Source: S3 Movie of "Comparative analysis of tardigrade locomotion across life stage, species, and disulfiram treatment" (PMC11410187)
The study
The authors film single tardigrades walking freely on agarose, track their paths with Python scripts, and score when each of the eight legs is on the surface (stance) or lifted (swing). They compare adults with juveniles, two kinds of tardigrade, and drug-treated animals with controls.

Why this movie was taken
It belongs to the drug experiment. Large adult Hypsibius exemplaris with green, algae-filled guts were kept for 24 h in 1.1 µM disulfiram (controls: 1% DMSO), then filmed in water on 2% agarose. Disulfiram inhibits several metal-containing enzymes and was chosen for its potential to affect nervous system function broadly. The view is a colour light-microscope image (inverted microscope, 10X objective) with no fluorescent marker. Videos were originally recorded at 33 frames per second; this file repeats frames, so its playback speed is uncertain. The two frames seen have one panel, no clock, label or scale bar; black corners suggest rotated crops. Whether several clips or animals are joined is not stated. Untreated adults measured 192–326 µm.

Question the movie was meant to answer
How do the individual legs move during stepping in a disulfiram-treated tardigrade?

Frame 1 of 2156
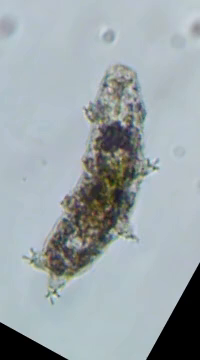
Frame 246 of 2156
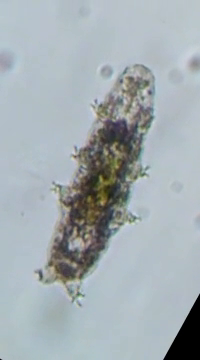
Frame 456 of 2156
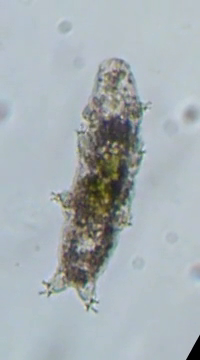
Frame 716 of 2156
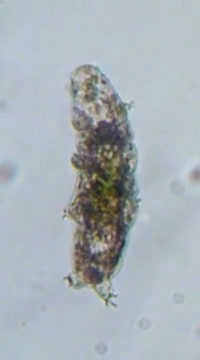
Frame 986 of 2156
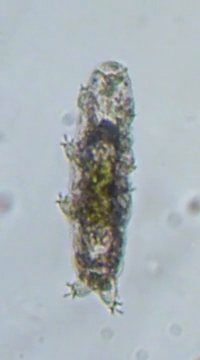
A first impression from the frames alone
Third legs and opposite rear legs let go almost together during straight walking. Seen (notes): each third leg lets go within about eight frames of the rear leg on the other side, over several steps. Unexplained: the background describes the rear pair mainly as gripping and steering, not as part of the walking rhythm. Inference: the last two ganglia may share a diagonal pattern, or unloading one leg may shift load and free its diagonal partner mechanically. The later long third-leg hold, during which rear legs still step, suggests the coupling depends on conditions.

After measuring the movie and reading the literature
Third legs step with opposite rear legs
In one short straight stretch of walking, all four third-leg lifts of this water bear came at almost the same moment as a lift of the rear leg on the other side, a diagonal pairing that the source paper already measured in over 100 animals.

Tardigrades walk on three pairs of side legs and carry a rear pair that also grips. The first reader noticed that, in straight walking, each third leg let go almost together with the rear leg on the other side, and took this as unexpected for a gripping pair.

Tests that did not help the claim come first. Over the whole movie the median diagonal lag (26.5 frames) is no tighter than chance (P=0.16) and hardly differs from the same-side lag (28); outside frames 300-610 only 1 of 12 third-leg lifts is within 8 frames of its diagonal rear leg. An automatic picker on the comparison movie found no diagonal effect; I set it aside because it tracked the body edge. No test of cause could be run.

Within frames 300-610 the event is there. All four third-leg lifts coincide with a diagonal rear lift: 325/325, 373/373, 509/507 and 565/567, while same-side rear lifts are 18-30 frames away. The rear legs step twice as often here, so 4 of 8 rear lifts have no partner. The stretch was picked for looking tight.

In the S2 comparison movie I hand-scored three animals: a control, a disulfiram animal and an untreated adult. In all three the third leg lifts about 0.2 of a cycle after the diagonal rear leg (0.19, 0.18, 0.20) and about two thirds of a cycle after the same-side rear leg. The diagonal leg is nearer in 35 of 55 lifts, with 19 against. None passes a rotation test alone (P 0.10-0.13), and same-side timing is the tighter of the two in two animals. A diagonal bias therefore also occurs without the drug; near-zero lag was seen as a run only in four steps of one animal.

The source paper reports the pairing outright. Fig 5A shows third and diagonal rear legs as strong swing partners, Fig 5E puts the lag near 0.2, and the text says they 'tended to swing simultaneously'. It also describes a likely reason: third-leg swings are suppressed while the same-side rear leg swings and released when it lands. In this window the right rear foot lands just before both right third-leg lifts, which fits but does not test it. Fig 4C shows the rear legs alternating, which would turn that same-side rule into a diagonal pattern; this step is my inference.

The reader's idea of a diagonal pattern that includes the rear legs and varies with conditions is partly supported. Nerve wiring and load transfer cannot be told apart here. The premise that rear legs stand outside the rhythm is not what this paper concludes. The finding is real in its stretch and already published in the same article, so I score it low.

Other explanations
1. A special tight diagonal coupling of the last two ganglia, with simultaneous release. For: 4 of 4 in the window. Against: 1 of 12 outside it, and in 3 of 3 S2 animals the third leg trails on average. About 4%. It would need recordings or lesions; untested.
2. Chance from similar step periods. For: selected window; whole-movie median lag no tighter than chance (P=0.16); no S2 animal passes rotation alone. Against: same sign and size of phase in 3 of 3 S2 animals and in the paper's pooled strides. About 25% as the reason these four lags were so small; under 5% as the reason for diagonal pairing in general.
3. Load transfer: unloading one leg frees its diagonal partner. Untested; would need softer gel or reduced rear grip, which no movie here has.
4. Disulfiram effect. Against: control and untreated adult show the same phase as the treated animal (0.19, 0.20, 0.18; one animal each), and the paper marks no significant change in the coordination measures it compared (Fig 7C). About 3%.
5. Image artefact (joined clips, repeated frames, rotated crops). Against: lifts are visible as curling claws in single crops. About 1%.

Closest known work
PMC11410187 (source, passages and figures opened): same leg pair, same species, same sign and size of lag as in the S2 animals, 103 untreated adults. What is left: the third-rear lag in treated animals, and the near-zero lag of four steps in one animal, neither of which is enough for a claim.
PMC8427173 (passages opened): panarthropod review with tardigrade data; states that the stepping rules (swing held during a neighbour's swing, likelier after touchdown) hold in H. exemplaris. Nothing on third-rear diagonal pairs in the passages read.
PMC6837179 (listed in a check, not opened): leg musculature only.
The original Nirody 2021 tardigrade paper was not found by search.

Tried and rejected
Automatic peak picking of third-leg onsets in S2 Movie went against the claim: diagonal median absolute lags 12, 10 and 9 frames against same-side 2, 10 and 4 (control, disulfiram, adult), rotation P 1.0, 0.61, 0.95. I rejected it because the third-leg band also caught the body edge moving with the same-side rear leg (several third and rear onsets fell within 0-2 frames) and it missed strides visible in the kymograph. That judgement was made after seeing the result. It was replaced by hand reading of narrower bands, which was not blind.
First kymograph band lay too close to the body and was redone.
The frame-repeat test found no cadence, so lags could not be turned into seconds.

